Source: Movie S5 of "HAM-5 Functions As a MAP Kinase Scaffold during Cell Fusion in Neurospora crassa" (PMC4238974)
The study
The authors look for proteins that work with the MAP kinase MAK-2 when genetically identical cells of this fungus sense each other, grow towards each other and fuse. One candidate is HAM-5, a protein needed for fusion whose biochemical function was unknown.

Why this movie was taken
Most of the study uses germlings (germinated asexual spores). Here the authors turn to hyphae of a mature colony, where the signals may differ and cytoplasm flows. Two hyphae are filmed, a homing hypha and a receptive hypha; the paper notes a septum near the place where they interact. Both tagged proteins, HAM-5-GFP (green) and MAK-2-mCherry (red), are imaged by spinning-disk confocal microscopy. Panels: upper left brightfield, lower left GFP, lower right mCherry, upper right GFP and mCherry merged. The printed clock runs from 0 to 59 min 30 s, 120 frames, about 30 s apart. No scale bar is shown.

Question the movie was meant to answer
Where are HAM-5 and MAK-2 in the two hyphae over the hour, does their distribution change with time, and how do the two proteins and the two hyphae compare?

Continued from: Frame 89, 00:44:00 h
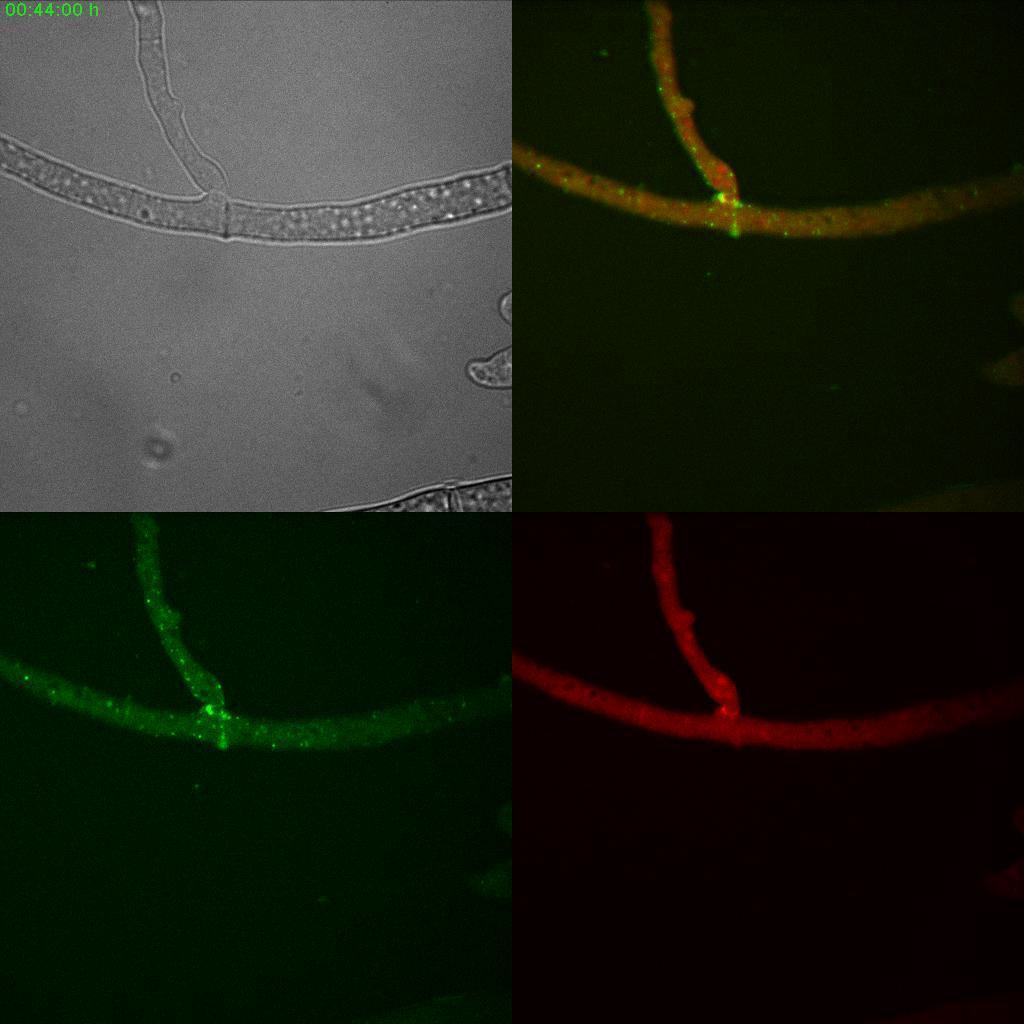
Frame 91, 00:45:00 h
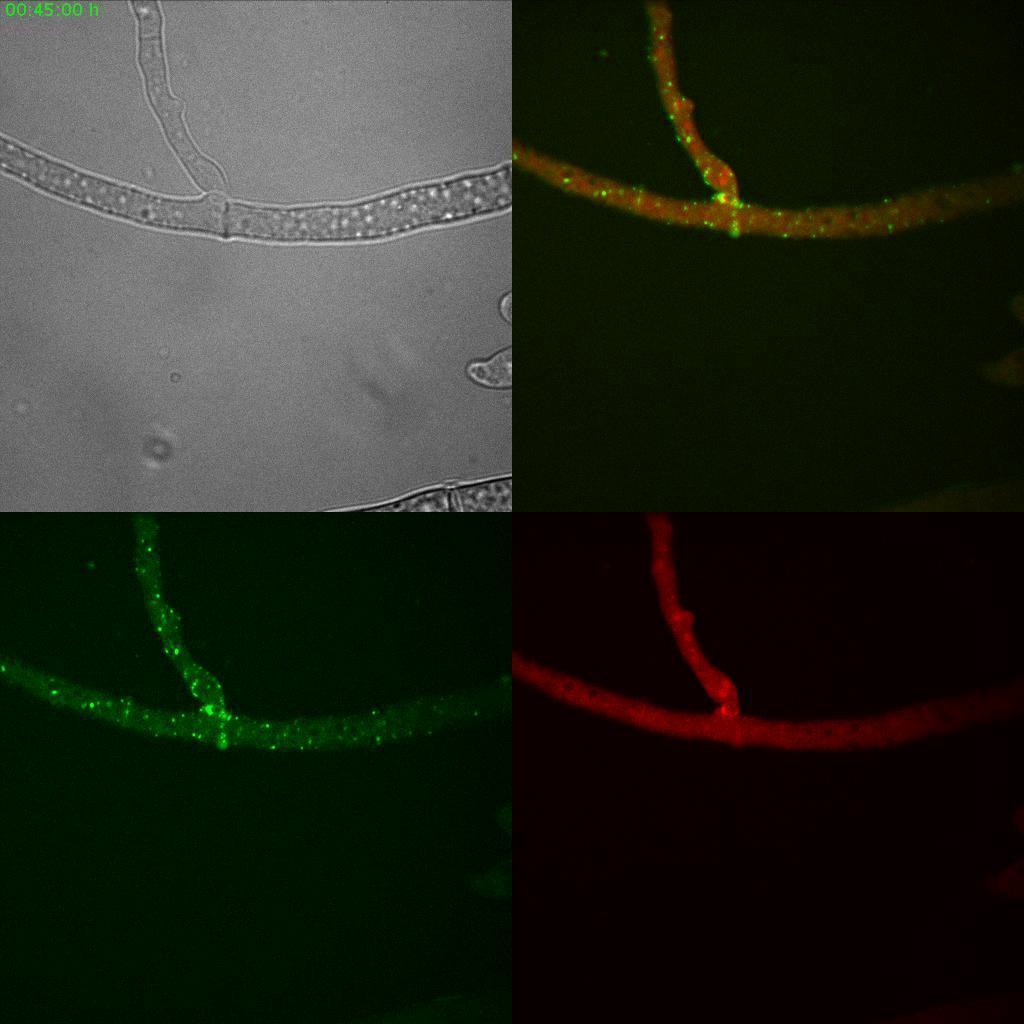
HAM-5 keeps assembling into puncta in both hyphae at once, nearing another shared peak. The puncta become brighter and more numerous from 44:00 through 44:30 to 45:00, and focus shifts only modestly over this minute, so the rise is probably real. The protein probably comes from the cytosolic pool: across earlier cycles diffuse HAM-5 fell relative to MAK-2 when puncta were abundant. Within this minute, however, the diffuse signal barely changes. Its larger drop at 44:00 affected MAK-2 too, so that step was mostly optical.

In the homing hypha, puncta now line the edges and surround the swollen apex, but they do not form a cap matching the one on the receptive peg. The peg keeps its bright HAM-5 clusters, and the septal line looks more broken into spots.

MAK-2 stays enriched on the peg beside HAM-5 without clearly joining the scattered puncta, so their association looks strongest at the contact. The junction neither advances nor visibly opens.

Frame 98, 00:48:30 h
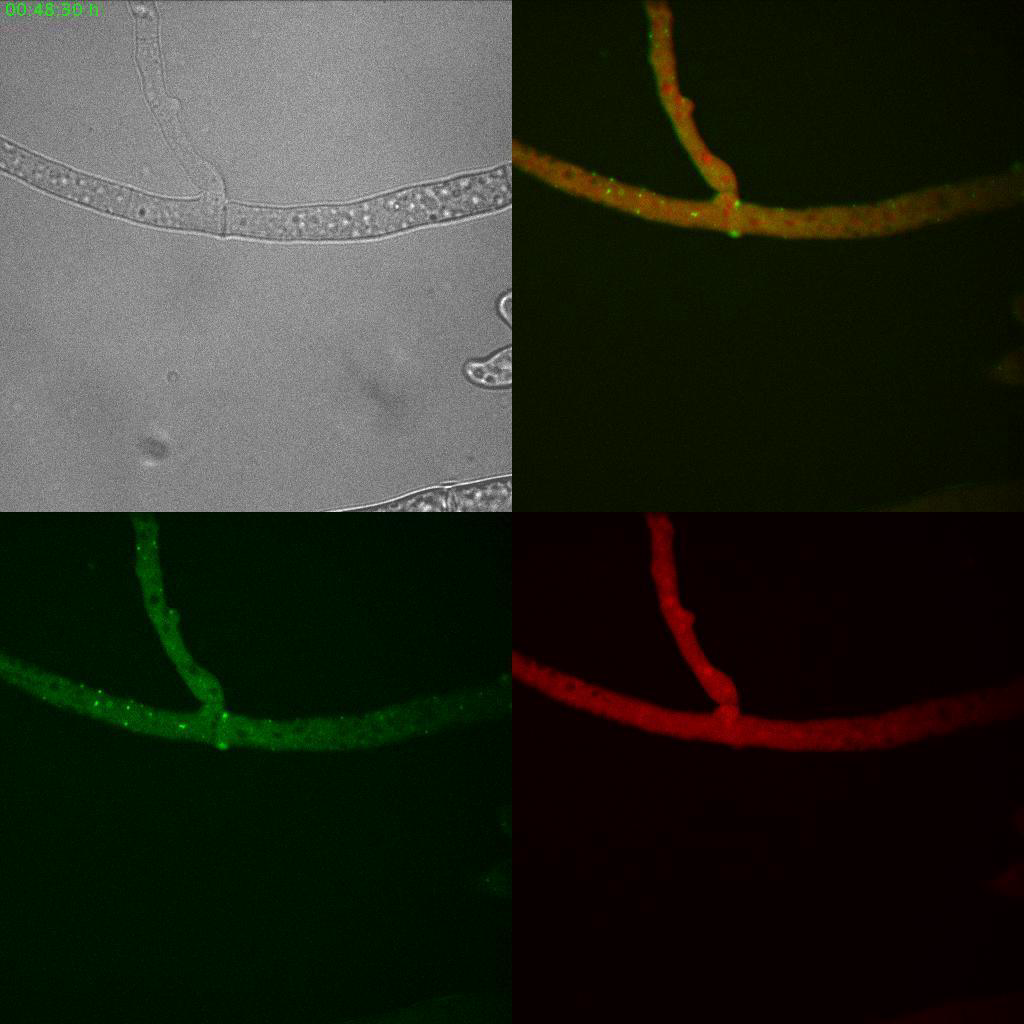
HAM-5 is dispersing again in both hyphae, completing another round of assembly and loss. Puncta stay plentiful through 46:00, thin from 47:00 and are sparse by 48:00 to 48:30, while the receptive walls and septum remain similarly sharp until 48:00, so most of this fade is real. HAM-5 was also largely dispersed at 41:30, about seven minutes earlier, and near 34:00 before that. Both hyphae change nearly in phase, unlike the turn-taking known between germlings and unlike these same hyphae before 24 min.

The receptive peg loses its HAM-5 clusters on a similar schedule, leaving spots at both edges of the septum, themselves dimmer than at the peak, and some puncta in the compartment on the peg's side. Diffuse HAM-5 looks brighter, but MAK-2's diffuse signal rises at least as much, so this brightening cannot be taken as release.

MAK-2's bright patches on the peg also weaken, suggesting it leaves with HAM-5. Its nuclear patches in the homing hypha, matching HAM-5-poor holes, are clear again, but this could be focus. No open pore or flow is evident.

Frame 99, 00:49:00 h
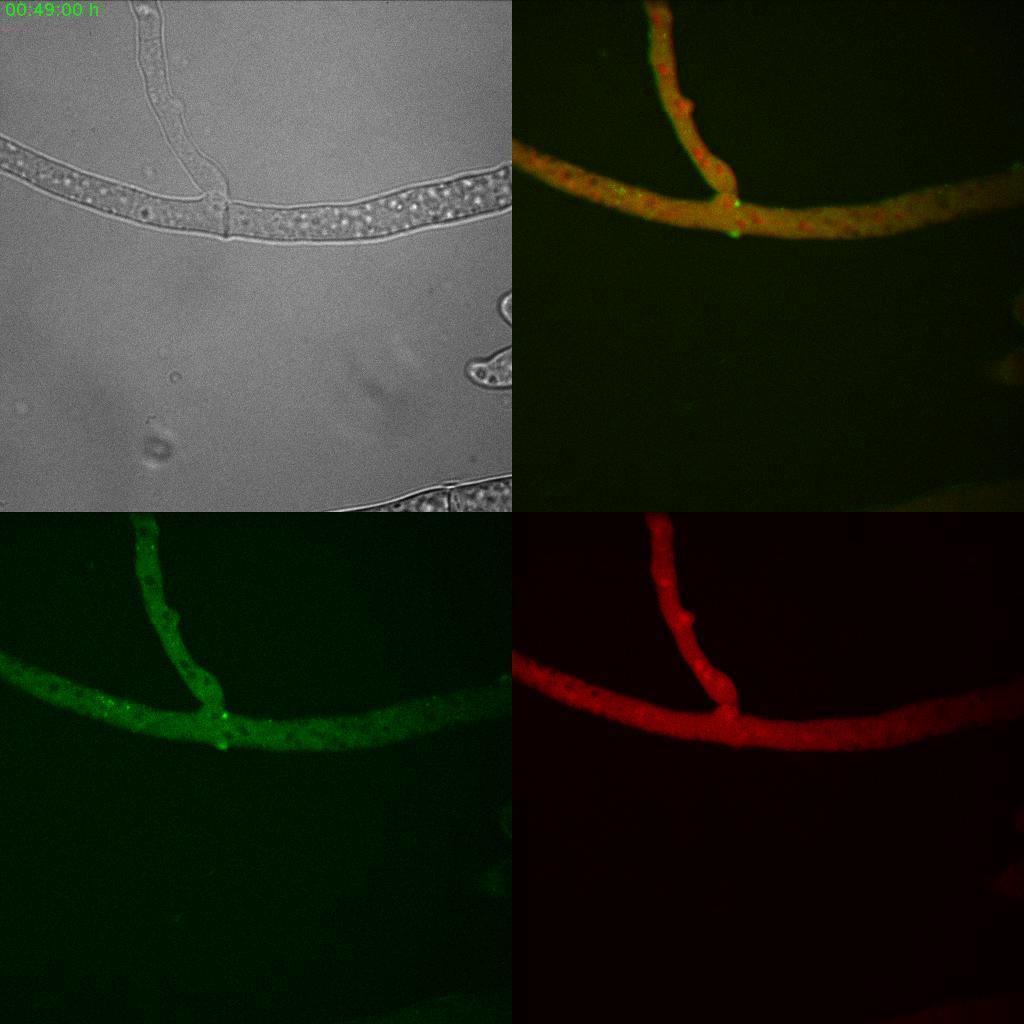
HAM-5 finishes dispersing in both hyphae. The puncta that lingered in the receptive compartment on the peg's side at 48:30 shrink to a small, dim cluster, the homing hypha keeps only faint ones, and the line across the septum fades. The cytosolic HAM-5 looks smoother, as expected if the assemblies are dissolving. Focus moved again, so some of this last step may be optical, but it continues the fade already under way by 47:00.

The spots at both edges of the septum remain while nearly everything else dissolves, though they are about a quarter weaker than at the 46:00 peak. Septal HAM-5 therefore follows the cycle without emptying, perhaps because part of it is anchored more firmly than the puncta and peg clusters.

MAK-2 has no cap on the peg. Its round patches in the homing hypha stand out more clearly against HAM-5-poor holes, fitting nuclei, but better focus could explain that without import. The junction shows no advance and no evident pore.

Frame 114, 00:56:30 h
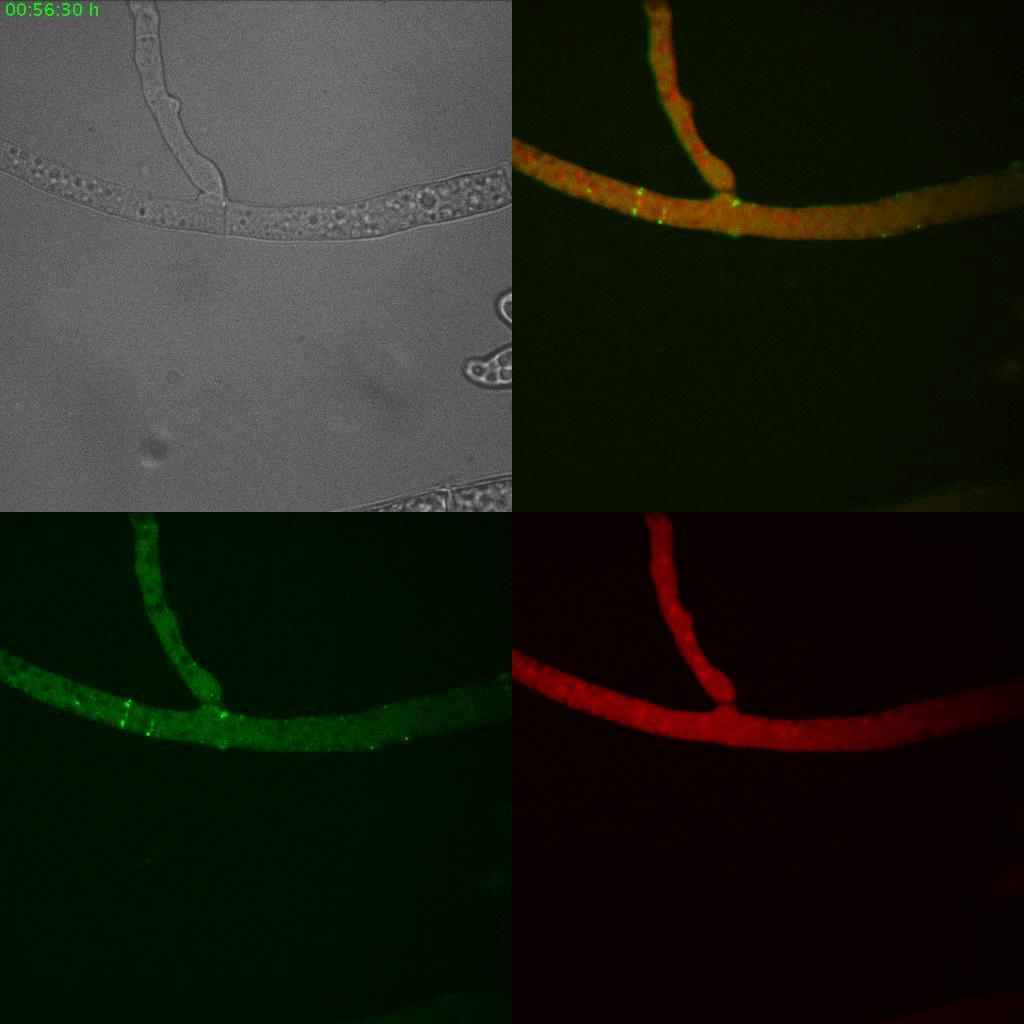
HAM-5 goes through another round of assembly and dispersal in both hyphae. Puncta are nearly absent at 50:00 and return from 51:30, with the homing hypha filling about a minute before the receptive one. They are plentiful from 52:30 to 54:30 and thin by 56:00. The rise begins before a plane change at 52:30, so it is real, although the final loss from the homing hypha at 56:30 may be partly optical. The previous peak was near 45:30 to 46:00, so the period is now about 8 minutes, and shared cycling fits better than turn-taking.

The peg regains HAM-5 near the peak, with a bright MAK-2 patch, and both weaken by 56:30, supporting co-recruitment at the contact.

In the receptive compartment on the peg's side, HAM-5 again draws transverse bands, building from about 51:00 and outlasting most other puncta. The one nearer the peg lies on a cross-wall that brightfield now shows clearly, as it did when HAM-5 marked it near 37 and 46 min. It is therefore a newly built septum, loaded with HAM-5 in each cycle. The second band has no visible wall.

A thin dark boundary still separates homing apex from peg, without evident fusion.

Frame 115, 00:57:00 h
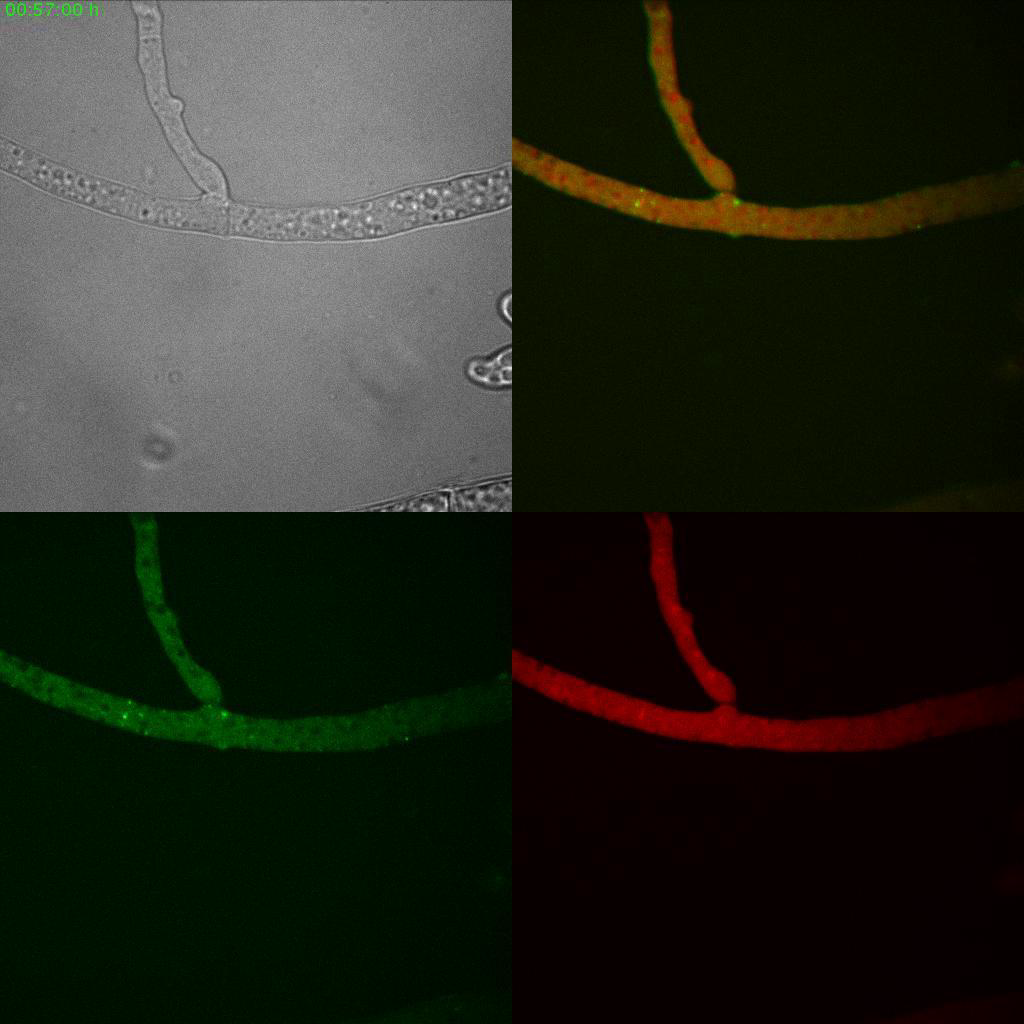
HAM-5 reaches another dispersed state in both hyphae. The two transverse bands in the receptive compartment on the peg's side break into a few spots, and the one nearer the peg almost vanishes, while cytosolic HAM-5 looks smoother. Focus shifted again, so this abrupt step may be partly optical, but it extends a fade under way since 55:00. With lows near 41:30 and 49:00, this third low fits a rhythm of 7 to 8 minutes shared by both hyphae.

The band nearer the peg marks the recently built cross-wall, so its loss shows HAM-5 leaving a septum that itself remains. HAM-5 is thus a periodic visitor to the new septum rather than a permanent part of it. The other band, with no visible wall, may be a transient cortical assembly. At the older septum, the near-edge spot persists beside the peg and the far-edge one is dimmer.

MAK-2 forms no cap on the peg. HAM-5-poor holes in the homing hypha are sharper and roughly match MAK-2 patches, as nuclei would, though better focus could explain the change. The junction neither advances nor visibly opens.

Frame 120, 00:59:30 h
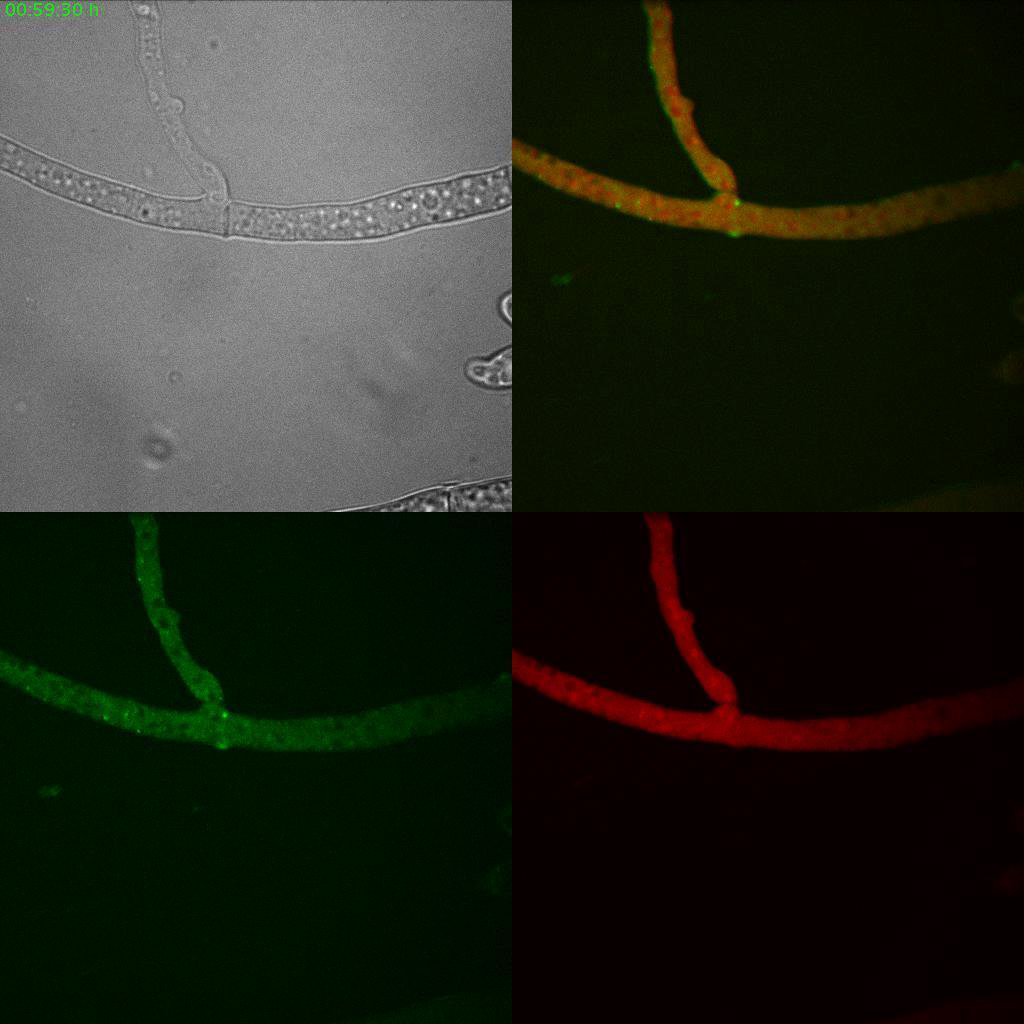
HAM-5 passes through its most dispersed state and then begins to reassemble in both hyphae. The remnants of the transverse bands linger at 57:30 and are nearly gone by 58:30. By 59:00 to 59:30 a few puncta reappear along the cortex of the receptive compartment on the peg's side and, faintly, along the homing hypha. Focus is similar from 57:30 onward, so this turn is probably real, though the rise is small and the movie ends before another peak. The low therefore falls nearer 58:00 to 58:30 than 57:00, making the rhythm closer to 8 minutes, with few cycles to judge it.

HAM-5 stays bright at both septal edges throughout, so the far-edge dimming at 57:00 was probably optical and this pool seems more stable than the puncta. MAK-2 remains mainly cytosolic and in probable nuclei, without a clear cap on the peg.

After an hour, the hyphae remain in contact without an evident pore or flow, so fusion is not shown.

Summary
Two hyphae of one colony build a contact while HAM-5 cycles between cytosol, puncta, septa and the contact cortex. Until about 24:00 the partners take turns: HAM-5 fills the homing hypha near 0:00, 7:30, 14:00 and 20:00, and the receptive hypha near 3:30, 10:30, 17:00 and 23:00. At 5:00–8:00 HAM-5 and MAK-2 form a crescent at the homing tip; by 10:30 the tip touches the receptive wall, where HAM-5 forms a cortical strip that spreads in each receptive phase. The receptive hypha then raises a peg beside its septum (rounded by 24:00). After a shared low at 25:00–27:00 both hyphae cycle together, with peaks near 29:30, 37:30, 45:30–46:00 and 53:00–54:30, and a HAM-5 cap forms on the peg each time. A new septum appears in the receptive hypha by about 36:00. At 59:30 a dark boundary still separates the cells, and no pore or flow is evident, so fusion is not shown.

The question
The movie answers much of it. HAM-5 occupies cytosol, puncta, septa and contact, and redistributes about every 6.5–7 minutes early and 8 minutes late. MAK-2 is mainly cytosolic and probably nuclear; it joins HAM-5 at the homing tip (5:00–8:00) and on the peg (28:30, 37:00, 44:00–45:00, 53:00), faintly at the septum and hardly at scattered puncta. The hyphae alternate before 24:00 and change in phase from 28:30. These swaps also occur within stretches of steady focus, so focal shifts alter their size but do not create them. Other work identifies HAM-5 as the MAK-2 pathway scaffold, with 3–5 minute oscillations in germlings (PMC4239118). Colocalisation here cannot show binding.

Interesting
1. The rhythm switches from opposed to shared between 24:00 and 28:30. The receptive hypha keeps its pace, while the homing hypha's main peaks are 9–10 minutes apart (20:00 to 29:30), as if it waited half a cycle. In germlings EOP-1 becomes synchronous after cells merge (PMC13075794), so a small or out-of-plane opening is possible, but the boundary persists. Confidence: high for the switch, low for its cause. Test: photobleach or photoactivate a cytosolic protein in one hypha.

2. A cross-wall forms in the peg-side compartment, and HAM-5 marks it near 37, 46 and 54 min, then leaves. The older septum's HAM-5 also rises and falls but never empties. Septa may be sites of periodic signalling. Confidence: high for the wall and recurrence, low for function. Test: membrane dye, and septa without partners.

3. MAK-2's probable nuclear patches in the receptive hypha sharpened as HAM-5 assembled (8:30–10:00, 13:00–16:00), hinting that nuclear MAK-2 may rise with, rather than against, HAM-5 assembly. Later cycles show no such link, so confidence is low. Test: a nuclear marker with z-stacks.

